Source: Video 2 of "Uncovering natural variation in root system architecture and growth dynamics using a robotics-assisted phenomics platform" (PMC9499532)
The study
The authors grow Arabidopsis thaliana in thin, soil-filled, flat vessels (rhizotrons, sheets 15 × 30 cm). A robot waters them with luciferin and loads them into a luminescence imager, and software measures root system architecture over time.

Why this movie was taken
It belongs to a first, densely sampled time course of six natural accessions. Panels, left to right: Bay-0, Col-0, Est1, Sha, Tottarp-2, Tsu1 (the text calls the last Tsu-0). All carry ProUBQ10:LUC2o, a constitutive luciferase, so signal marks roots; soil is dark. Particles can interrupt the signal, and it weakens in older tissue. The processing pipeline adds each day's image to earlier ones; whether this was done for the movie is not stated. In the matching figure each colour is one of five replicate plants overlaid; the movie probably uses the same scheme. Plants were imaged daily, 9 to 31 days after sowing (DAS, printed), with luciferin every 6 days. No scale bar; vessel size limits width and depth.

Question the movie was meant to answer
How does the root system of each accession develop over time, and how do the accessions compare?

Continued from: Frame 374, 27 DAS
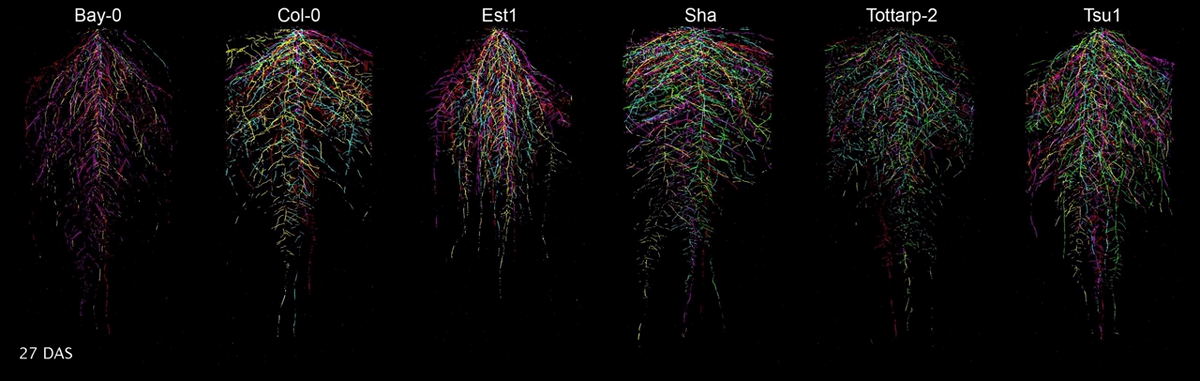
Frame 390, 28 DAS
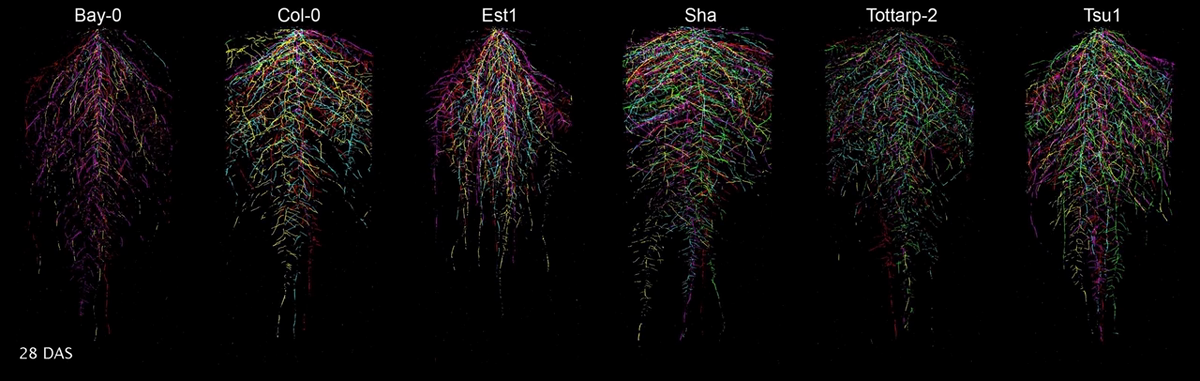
Most deep axes have now slowed or stopped, and the root systems keep growing mainly by branching behind their tips. The deepest signal in Sha, Tottarp-2 and Tsu1 hardly moves, Col-0's two leading axes do not advance at all while a third axis catches up to almost the same depth, and further axes in Bay-0 and Sha reach that level. Est1's primary, with shallower soil still to cross, descends more than 1 cm, so growth is not slowing everywhere. Its gap to the others narrows to about 2 cm, mainly because they are held up.

The bare ends also behave as an arrest predicts. In Sha, side roots become denser and appear lower on the outer and inner axes, while Col-0's unbranched stretch shortens by about 1.5 cm. Primordia founded earlier are probably still maturing and emerging after tip advance has slowed or stopped, although brighter signal could reveal some already present. Est1's advancing primary, by contrast, keeps a sparsely branched end.

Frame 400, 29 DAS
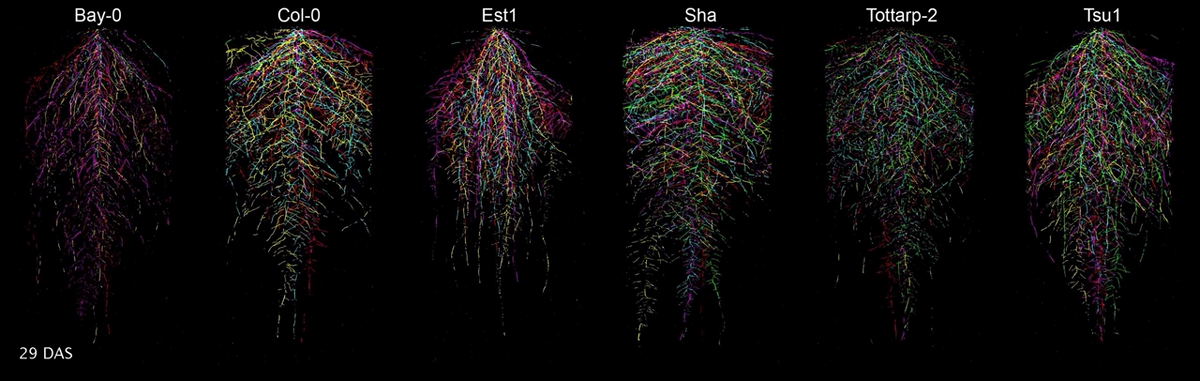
The root systems now grow mainly by turning recently bare axis into branched root. In Sha, two neighbouring inner axes that were almost unbranched at 28 DAS gain many short side roots, while one keeps a bare lower end. The overlay probably assigns these axes to different plants, so their similar timing supports a shared maturation programme in which primed pericycle founder cells emerge as laterals a few days later. Stronger signal could reveal some laterals that were already present.

Slightly higher, existing Sha laterals lengthen by roughly 1 cm into empty flank soil, and side roots from the outer and inner axes extend toward each other. Their own meristems are therefore probably active even though the deepest signal barely moves, as in Col-0, Tottarp-2 and Tsu1, which fits a limit local to the deepest soil rather than plant-wide slowing. Est1's faint deepest track descends about another 1.5 cm, further closing its depth gap, and its steep laterals also extend.

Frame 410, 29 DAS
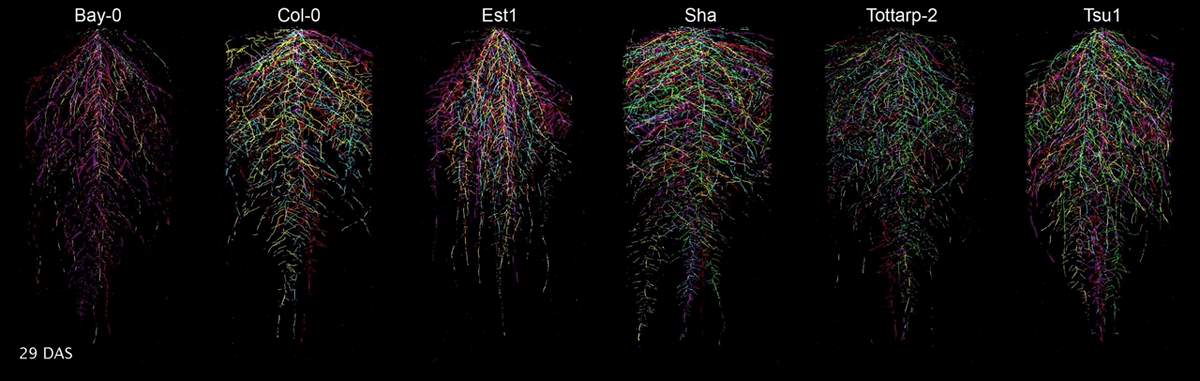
None of the six root systems visibly grows here: Bay-0's laterals, the deep axis tips and the bare distal ends are all unchanged. Both frames carry the 29 DAS label, so one daily image is probably being held, and the stillness says nothing about meristem or elongation activity.

The standing axes set up a further test of arrest. Sha's outer axis and Tsu1's central axis carry side roots to within roughly 2 cm of their ends, whereas Col-0's two leading axes still end in about 2.5 to 3 cm without clear laterals. These Col-0 tips last advanced at 27 DAS, so their youngest tissue was probably made then and its primordia have had only about two days to develop. If the delay is four or five days, these ends should gain laterals by about 31 to 32 DAS. A bare end that persisted beyond that would point to slower primordium development in deep soil, or to side roots too dim to detect.

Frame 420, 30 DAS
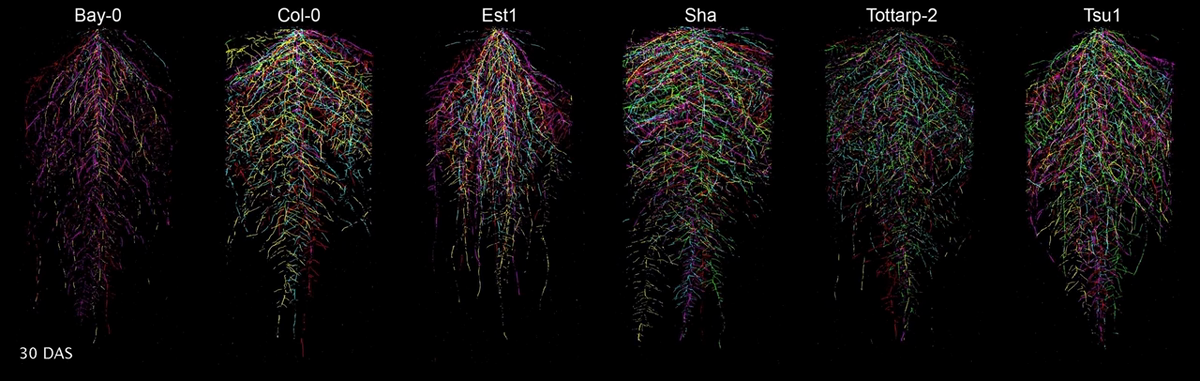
Deep elongation continues in one Col-0 plant, while laterals fill in behind most tips. One Col-0 axis advances a little over 1 cm beyond the depth where most tips had gathered, so no common floor lies at that level. Local wetness, obstacles or soil depth may instead differ between vessels. Est1's primary, which had been gaining 1 to 1.5 cm per day, adds only about 0.3 cm and now ends close to the Sha, Tottarp-2 and Tsu1 tips, as if it too had met conditions that slow deep growth; one day cannot exclude a dim tip.

The axis advancing furthest in Col-0 keeps several centimetres of bare end, while its side roots higher up lengthen. On the neighbouring Col-0 axes, which do not advance, laterals appear closer to the ends. This partly bears out the prediction that a slowed axis becomes branched nearer its tip as older primordia emerge, while a growing tip keeps adding immature tissue. In Est1, an outer lateral tip still descends about 1 cm as side roots lengthen higher on it, so its meristem and its pericycle-derived branches are probably active together even as the primary slows.

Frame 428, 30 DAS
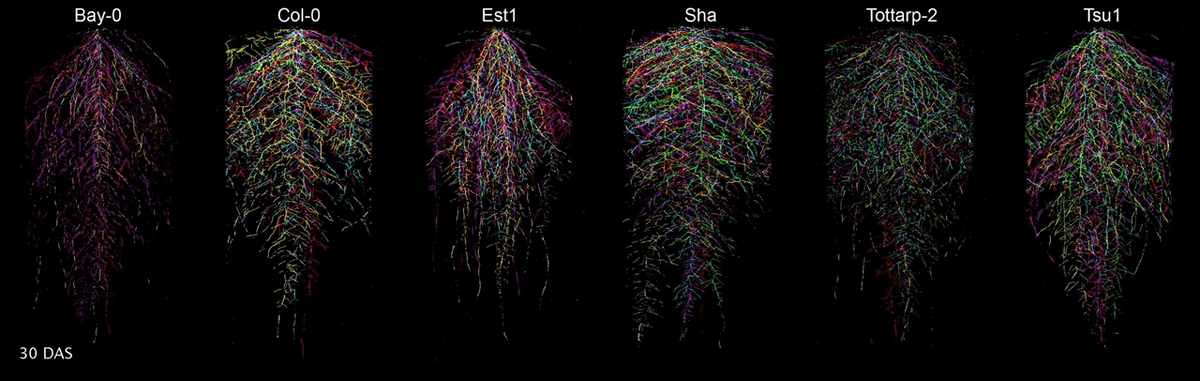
None of the six root systems visibly grows here: Bay-0's laterals, the deep axis tips and the bare ends are all unchanged. Both frames carry the 30 DAS label, so one daily image is probably being held, and the stillness says nothing about meristem or elongation activity.

Col-0's deepest axis lies about 2.2 maximum crown widths below the surface, so in a 30 cm deep vessel the walls can confine visible roots to no more than about 13.6 cm. With an opening of about 11–12 cm, that axis has reached roughly 25 cm, close to the base of the soil but probably not touching it.

With maximum depths now similar, the accessions differ more in where their laterals go. Sha fills the flanks well into mid-depth, whereas Est1 leaves gaps between steep laterals below its crown. This fits different lateral set-point angles, though overlaid replicates and dim signal limit comparisons of density, especially for the fragmented Bay-0 and Tottarp-2 systems.

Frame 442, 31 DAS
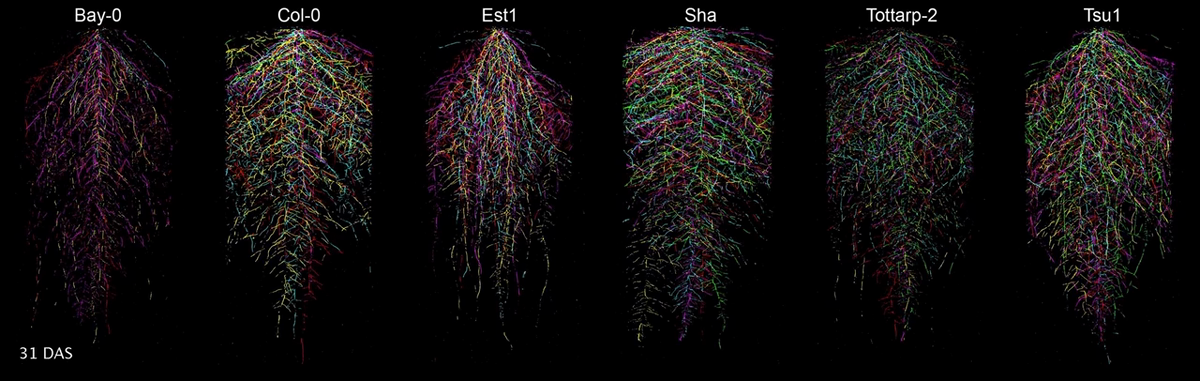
Col-0 now grows mainly through laterals at mid-depth. Those on its main axes extend about 1 cm outward and downward into sparse soil on both flanks, so their meristems and elongation zones are probably active. They stay longer above and shorter toward the axis tips, as sequential emergence predicts.

Deep growth has not ended either. Col-0's leading tip gains about half a centimetre and Est1's primary about 0.8 cm, so its near-halt at 30 DAS was not a lasting arrest. Tsu1 gains an oblique tip segment a little over 1 cm below its earlier limit, perhaps partly missed before. Bay-0, Sha and Tottarp-2 barely deepen. Tsu1 now matches Col-0's depth, again speaking against one common floor; local obstacles, wet soil, slower growth or dim tips could hold the others.

Two Col-0 axes whose tips have not moved since 27 DAS now carry side roots to within about 1.5 to 2 cm of their ends, so my prediction for 31 DAS is largely met. The last stretch may simply not be old enough yet, or its young laterals may be too dim to detect.

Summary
Each Arabidopsis plant builds its root system with two linked programmes. A tip meristem drives the primary root down, and pericycle-derived laterals, presumably primed by auxin, emerge from older tissue and then branch in turn. ProUBQ10:LUC2o marks root that has access to luciferin; once lit, signal never fades, so the images are almost certainly cumulative and show where roots have been.

At 9 DAS all six accessions were short, near-vertical seedling roots. By 12 DAS oblique laterals fanned from the crown, and branching then followed the tips downward, leaving bare distal ends. Main axes descended roughly 1 cm per day at first and up to about 1.5 cm per day around 19–24 DAS, with Est1 slower over 16–22 DAS. By 22 DAS most crowns had reached the walls.

From 26–28 DAS many deep tips slowed at about 24 cm, while bare stretches, notably in Sha, gained side roots and mid-depth laterals filled the flanks. Col-0, Est1 and Tsu1 still gained depth at 31 DAS. Scale is inferred, each daily image is held for many frames, and the 23 DAS label repeats the 22 DAS image.

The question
The movie answers this partly. Shared development is clear: primary descent, top-down branching, then infilling (9, 12, 22, 25, 28 and 31 DAS). Differences in shape are also visible. Est1 was narrowest until the walls evened out widths, and shallowest until about 29 DAS, with steep laterals (22–28 DAS), while Sha sent shallow laterals to the flanks and later filled mid-depth. Sha's one-sided spread at 12 DAS came from a single replicate. Col-0 and Tsu1 ended deepest, but final depths differed by only about 7%.

Ranking by root length, density or speed is not secure: replicates are overlaid, Bay-0 and Tottarp-2 are fragmented, tips can be missed, walls truncate spread, and signal drops abruptly at mid-frame in all six panels, possibly where two camera fields join. Root death is hidden because images accumulate.

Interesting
1. Bare ends shorten once axes stop. Two Col-0 axes did not advance after 27 DAS, yet their unbranched ends shrank from about 5.5 cm to 1.5–2 cm by 31 DAS, while a neighbouring Col-0 axis that kept advancing stayed bare for several centimetres. Sha's slowed axes filled similarly by 28–29 DAS. Primordia may mature on their own clock after elongation stops. Fairly sure of the pattern. Test with a DR5 or primordium reporter in single plants, with tips blocked at known times.

2. Est1 laterals act as parallel deep axes. One descended about 1.4 times as far as its primary over 19–22 DAS, others kept pace at 24 DAS, and older stretches branched again. This could reflect a steeper lateral set-point angle. Fairly sure of the pattern, unsure of the cause. Test by tracing replicates separately, reorienting plants, and mapping angle in Est1 × Sha progeny.

3. Tips of five accessions gathered at about 24 cm by 27 DAS, several centimetres above the vessel base, and Est1 slowed for a day on arriving there, yet Col-0 and Tsu1 later passed that level. Wet, poorly aerated deep soil could explain this better than a common floor: such vessels have been kept standing in about 2 cm of water (PMC4589753), and low oxygen slows Arabidopsis primary roots (PMC7464498). Low confidence. Test with deeper vessels, moisture and oxygen sensors, and a tip-growth reporter.

